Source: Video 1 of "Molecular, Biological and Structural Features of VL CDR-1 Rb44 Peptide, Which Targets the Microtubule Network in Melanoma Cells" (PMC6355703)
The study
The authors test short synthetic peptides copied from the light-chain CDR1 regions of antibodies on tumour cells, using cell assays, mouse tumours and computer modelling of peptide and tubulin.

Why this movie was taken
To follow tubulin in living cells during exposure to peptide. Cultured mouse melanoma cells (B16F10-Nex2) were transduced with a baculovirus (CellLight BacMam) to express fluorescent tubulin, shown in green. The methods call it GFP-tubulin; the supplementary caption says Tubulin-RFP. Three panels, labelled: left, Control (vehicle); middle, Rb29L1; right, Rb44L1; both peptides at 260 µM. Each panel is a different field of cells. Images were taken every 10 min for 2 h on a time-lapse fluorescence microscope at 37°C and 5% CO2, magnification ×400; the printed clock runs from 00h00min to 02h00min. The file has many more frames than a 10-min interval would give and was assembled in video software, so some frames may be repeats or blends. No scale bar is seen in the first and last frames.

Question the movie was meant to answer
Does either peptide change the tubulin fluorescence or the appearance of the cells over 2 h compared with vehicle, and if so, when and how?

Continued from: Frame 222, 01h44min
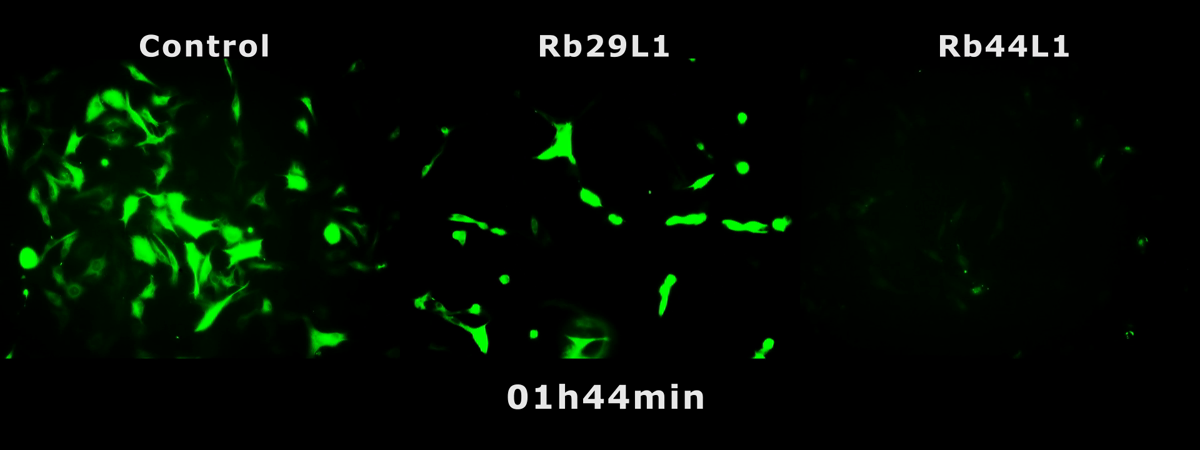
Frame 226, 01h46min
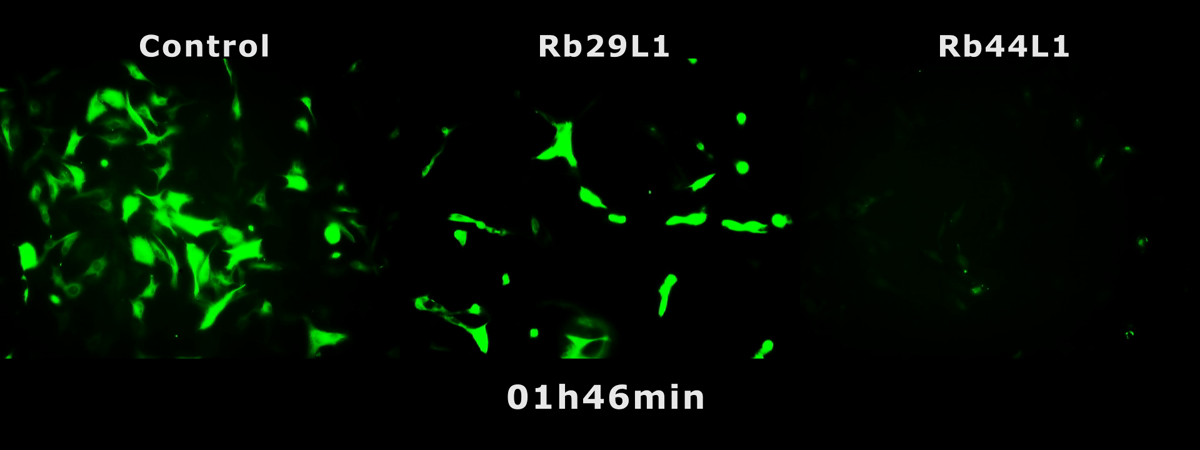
The tailed control cell that had rounded by 01h44min is changing shape again. It lengthens into a block with angular corners, and its lower end points toward the tail fragments, where the main one stretches into a thin sliver. The cell may be re-spreading along residual adhesions or a tether after a transient contraction, or elongating in anaphase; one step does not decide between them. Nearby, a dim, spread cell shrinks into a small, bright oval, and beneath a smooth oval cell at the right of the field a very faint cell does the same. Mitotic rounding is likely for both, since similar cells in this field went on to split, and concentrating their cytoplasm would explain the brightening. In the central cluster, cells narrow and open a gap at their upper border, while one lower neighbour sends out a fine process.

Under Rb29L1, most cells keep their tubulin: the small, long-rounded body at the lower left shrinks into a short, irregular rod, and a faint cell nearby broadens and brightens.

Rb44L1 remnants remain unchanged, without recovery. The control changes again arrive in one step, so their speed is unknown.

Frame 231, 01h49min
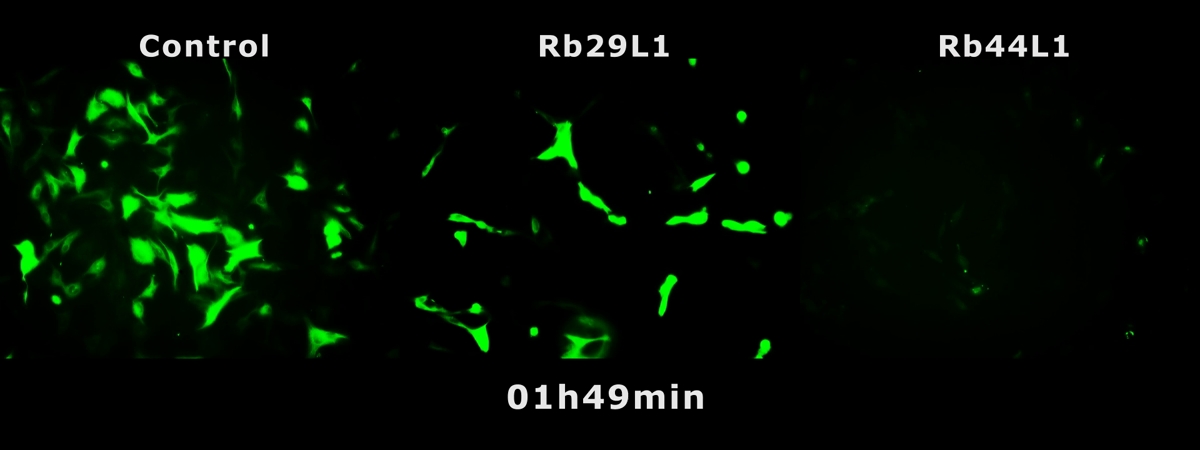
One Rb29L1-treated cell has now lost most of its tubulin signal. The small body in the lower left part of that field, rounded since 01h02min and irregular by 01h46min, is a faint ghost of about the same size at 01h49min. It does not spread as it dims, so leakage of soluble tubulin or detachment fits better than flattening; after such long rounding, death from a stalled or failed division is possible. Nearby, a spindle-shaped cell lengthens to touch its small neighbour.

Control cells are dividing. The smooth, oval cell at the right of the field, round for several images, becomes two unequal lobes with a constriction between them, probably cleavage, although blebbing could look similar. The small, bright body beneath it becomes a dumbbell, a clearer sign of cytokinesis. At the lower left, a dim cell with a round, dark nucleus now shows two bright spots where the nucleus lay, probably asters of a forming spindle. The tailed cell's lower part broadens and its upper end becomes a knob.

Rb44L1 remnants show no recovery.

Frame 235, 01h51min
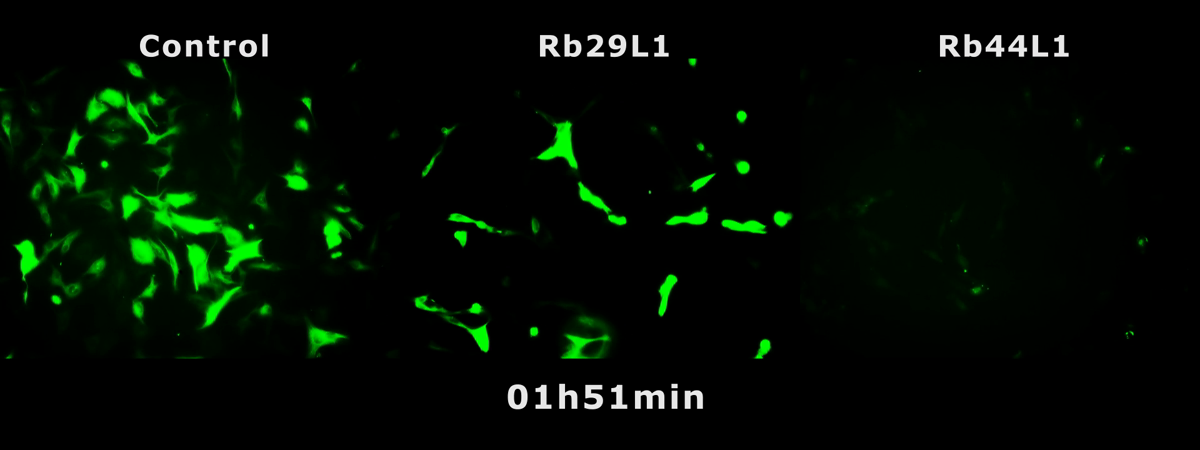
No cell in any of the three fields visibly changes shape or tubulin signal over this interval. Even the control cells, which reshape readily elsewhere in the movie, hold their outlines, so this stillness is probably a held or repeated image rather than cells pausing, and it says nothing about peptide action.

The state at the last change therefore stands. Under Rb29L1, most labelled cells still hold tagged tubulin, including the spindle-shaped cell touching its small neighbour and the cell with a thin, beaded process. The small body that faded by 01h49min has not brightened again, but an unchanged image cannot separate leakage from flattening, detachment or loss of focus. Rb44L1 remnants stay faint, without recovery, though this adds no independent evidence that their loss is permanent.

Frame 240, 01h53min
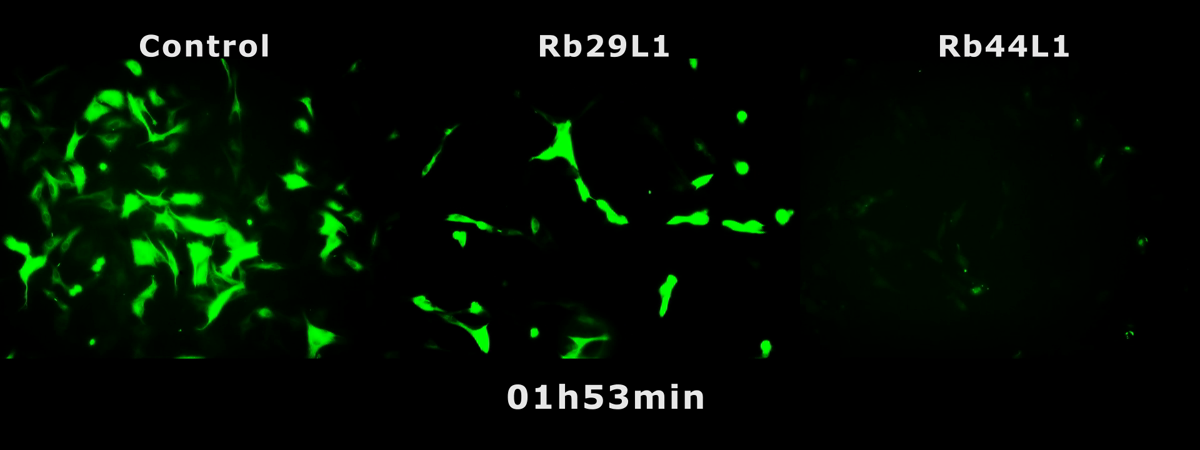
Several control melanoma cells are dividing at once. At the lower left, the dim cell that had shown two bright spots rounds into a ball and then pinches into two lobes; the neighbour to its upper right does the same, and the small oval beside it is already an elongated pair with bright dots. The dumbbell beneath the right-hand cell spreads into a faint pair, while that cell's two lobes become angular, with a narrow waist, as daughters re-adhering would. At the bottom, a barely visible cell shows two bright spots, then becomes a compact ball, consistent with spindle poles at mitotic entry. The tailed cell becomes forked, with a new tail along its former track and its upper lobe narrowing from the rest, so division is as likely as recovery from contraction.

Under Rb29L1, the spindle-shaped cell becomes beaded and thins at its upper end, now nearly meeting the triangular cell above. One small round body near the upper right broadens into a dim, angular outline with internal detail, so it is probably re-spreading after long rounding rather than leaking.

Rb44L1 remnants show no recovery of shape, now alongside fields that did change.

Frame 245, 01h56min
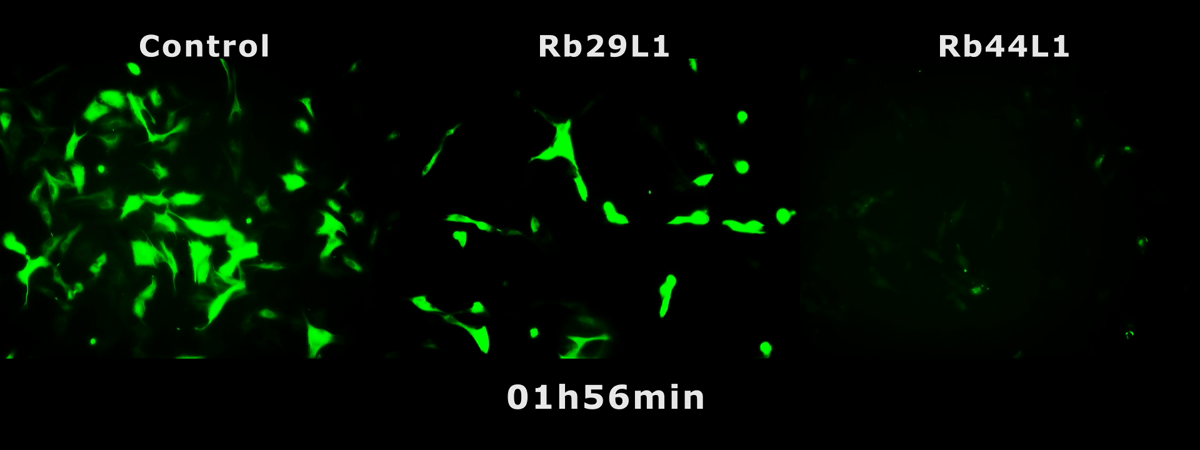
Control melanoma cells are moving through late division together. The two small cells at the lower left that had just pinched become irregular and dimmer, with dark interiors in their halves and a bright link between them, as expected when nuclei re-form, daughters flatten and the bridge narrows to a midbody. The tailed cell at the left edge is probably dividing too: its upper knob is now a rounded body joined to the angular lower part by only a thin, beaded thread, which after its rounding and elongation looks like late cytokinesis, though a stretched cell remains possible. In the central cluster, one cell draws out a corner while a gap opens between two others.

Under Rb29L1, the beaded spindle-shaped cell parts at its thin middle: its upper piece now abuts or joins the triangular cell, while the lower end is compact and separate. Both stay bright, fitting separation of touching cells or late division rather than leakage.

Rb44L1 remnants show no recovery. The changes arrive in one step, hiding their true speed.

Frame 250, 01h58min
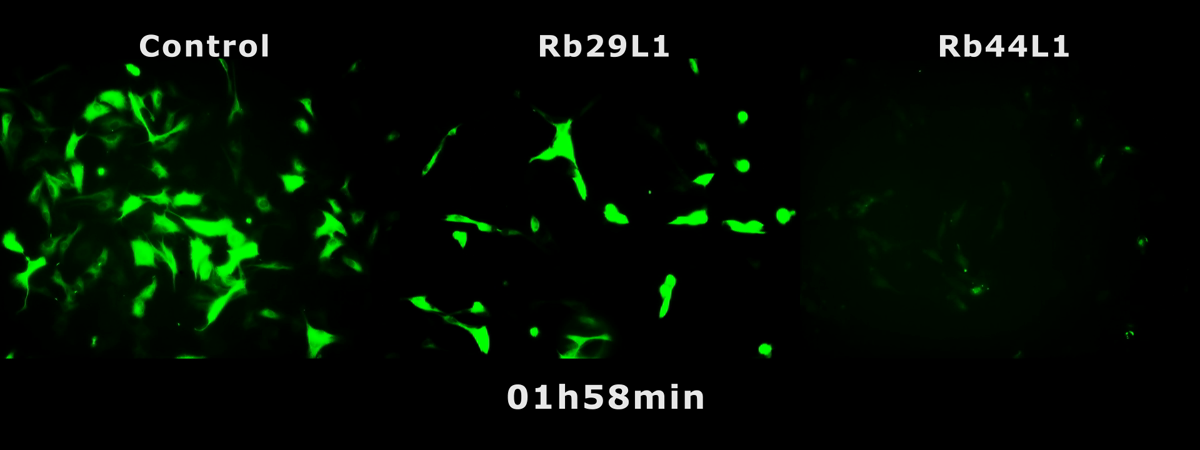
Daughter cells from the latest control divisions are spreading. The two small pairs to the right of the tailed cell lengthen, dim and lose their bright rims while small bright dots, probably midbodies, remain between their halves, so the dimming comes from flattening and thinning of cytoplasm rather than tubulin loss. At the bottom of the field, the compact body that had begun as two bright spots elongates and narrows in the middle, probably the start of cleavage. The tailed cell withdraws most of its tail, while its rounded upper body stays beside the angular lower part with a small bead still between them. Late cytokinesis remains plausible, although a retraction fibre could look the same. In the central cluster, one cell draws its lower corner into a finer process.

Under Rb29L1, cells keep their tubulin and change only slightly at their edges, and the two parted bodies stay separate. Rb44L1 remnants show no recovery. The control changes arrive in one step, so their speed is unknown.

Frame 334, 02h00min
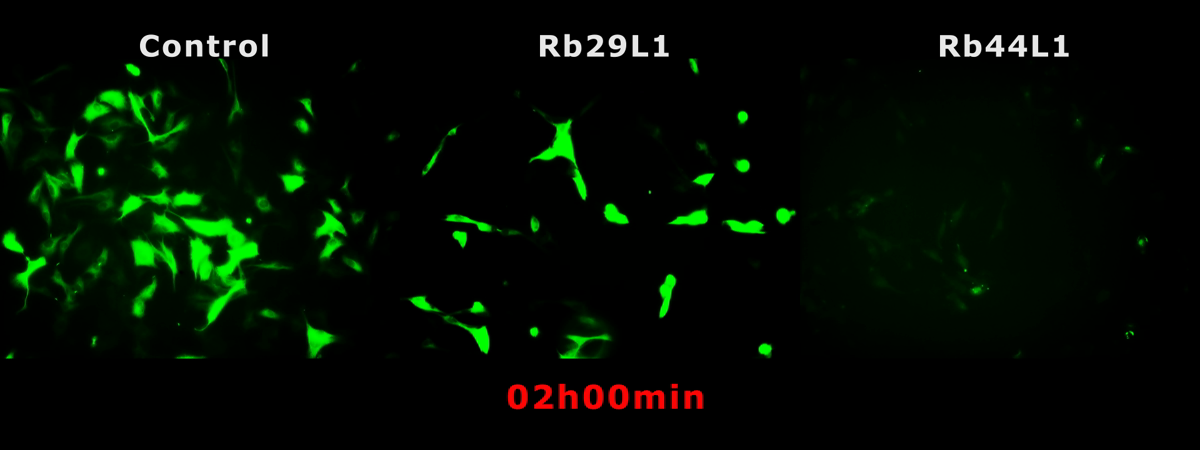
No cell in any field visibly changes between 01h58min and 02h00min, and since even the restless control cells hold their outlines, this is a held final image rather than a pause.

The end state still answers the movie's question. Vehicle-treated cells remain bright and spread or branched, after repeated divisions. Most labelled Rb29L1 cells retain tagged tubulin in compact, rod-like or branched forms, and their bright area has grown since mid-movie. Several probably divided, so this peptide neither empties the field nor stops every spindle, but two cells near the upper right remain round after long rounding, leaving a partial effect possible.

Rb44L1 cells remain faint, elongated remnants with a few bright puncta, perhaps aggregated or trapped tubulin; haze over this field is slightly higher than before, without any cell regaining its shape. Their earlier abrupt loss still fits membrane leakage and probable death better than microtubule depolymerization alone, although quenching or degradation of the tag is not excluded. With one field per treatment and no polymer or viability marker, direct action on tubulin remains unproven.

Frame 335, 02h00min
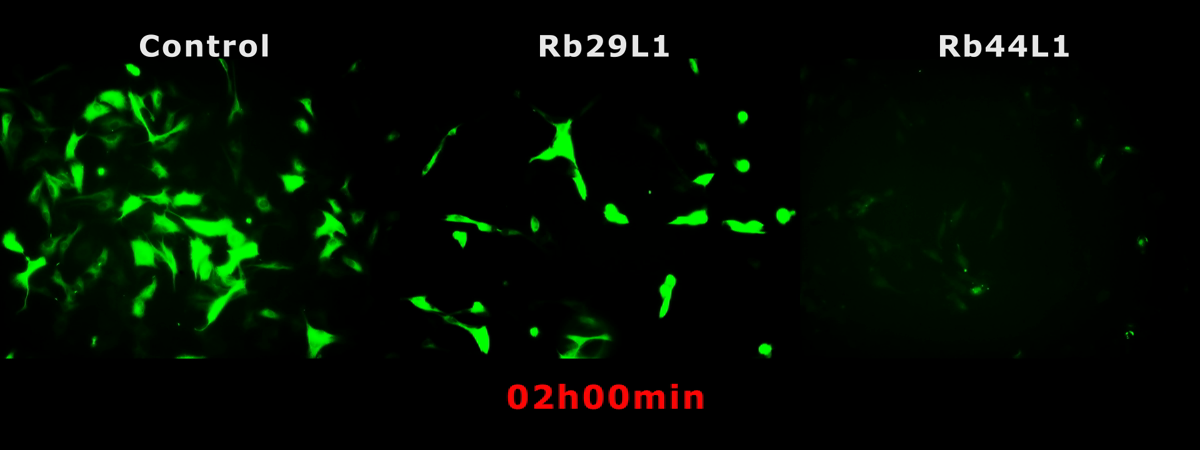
No cell changes shape or tubulin signal here: the clock stays at 02h00min and control, Rb29L1 and Rb44L1 cells all keep their outlines, so this is a held final image. It adds no biological time and no new evidence that the Rb44L1 loss is permanent or that the Rb29L1 cells are stable.

The earlier conclusions therefore stand. Rb44L1 cells lost tagged tubulin within the first 45 minutes or so of printed time and did not recover their shape or signal, which probably reflects membrane leakage and death. Most labelled Rb29L1 cells kept theirs while contracting, re-extending and, in several cases, probably dividing, as control cells also did, though a few stayed rounded for long. Whether either peptide acts on microtubules themselves remains open, because single filaments are not resolved and the brightest cells are saturated. Imaging polymer and chromosomes at higher resolution alongside a membrane-integrity dye, in replicate fields, would separate a direct tubulin effect from loss of cell contents.

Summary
Mouse melanoma cells keep their shape and divide using microtubules, tubulin polymers that exchange subunits with a soluble pool, alongside actin-based contraction and protrusion. Tagged tubulin here reports both pools together.

Control cells stayed bright, withdrew and regrew processes, and divided repeatedly: at least ten probably rounded, pinched and re-spread, many leaving a bright midbody-like dot, including a pair near the upper left at 00h28min and a group after 01h48min. Some dim cells first showed two bright spots, probably spindle asters.

Rb29L1-treated cells mostly kept their tubulin. Faint cells dimmed with the haze by 00h15min, then many cells became compact and brighter. Four probably divided, at about 00h12min, 00h58min (two) and 01h07-01h12min. A few others stayed round for a long time; one of these became two-lobed, re-rounded and lost its signal at 01h49min.

Rb44L1-treated cells faded, then emptied abruptly: a burst of outer cells at about 18-25 min, then the central cluster from about 28 to 42 min, leaving thin, beaded remnants that never recovered their shape. Membrane leakage and death probably explain this better than depolymerization alone, which should leave soluble tubulin inside cells.

The printed clock is doubtful. New control and Rb29L1 images appear about every 2.3 printed minutes, but early Rb44L1 images only every 3.5, against a stated 10-min interval, so speeds cannot be compared safely between panels.

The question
The movie answers partly. For Rb44L1, the loss is clear: bright, spread cells at 00h00min are faint remnants by 00h49min and stay so, while control cells remain bright. Rb29L1 causes no comparable loss, and its cells can still round, cleave and re-spread. Compact shapes and prolonged rounding are more noticeable there than in the control, so a weaker effect is possible but not shown. The movie does not show whether either peptide acts on interphase microtubules: filaments are unresolved, bright cells are saturated, and there is one field per treatment and no viability marker. In other work, a related antibody-derived peptide, C36L1, lowered tubulin fluorescence in the same cells and also promoted depolymerization of purified tubulin (PMC4585759); fluorescence loss alone cannot make that distinction.

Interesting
1. Rb44L1-treated cells emptied abruptly at different times, one staying bright beside collapsed, knobbed neighbours. This suggests each cell crosses a damage threshold, such as membrane rupture; loss of membrane integrity has been seen with another peptide on these cells (PMC8861012). I am fairly confident of the pattern, less of the cause. Test with a membrane-integrity dye and a second, untargeted cytoplasmic protein: leakage should remove both.

2. Most Rb44L1 remnants faded further after emptying, while a few compact puncta brightened. The puncta could be aggregated tubulin, stabilised polymer or trapped protein, or partly a focus change. Confidence is low. Test by fixing cells after loss, staining tubulin at high resolution, and checking whether nocodazole or cold removes the residue.

3. Under Rb29L1, some cells divided while a few stayed round, one apparently failing to cleave before it emptied. This might be mitotic delay in the more sensitive cells, or loose adhesion. Confidence is low with so few cells. Test with a chromosome marker, timing rounding to cleavage in replicate fields against a scrambled peptide.

4. Rb29L1 cells brightened from mid-movie while a small static bright speck in the same field did not, so a simple change of display gain is unlikely. Thicker cytoplasm or rising BacMam expression could each contribute. Test with unsaturated confocal volumes and an inert fluorescent control protein.

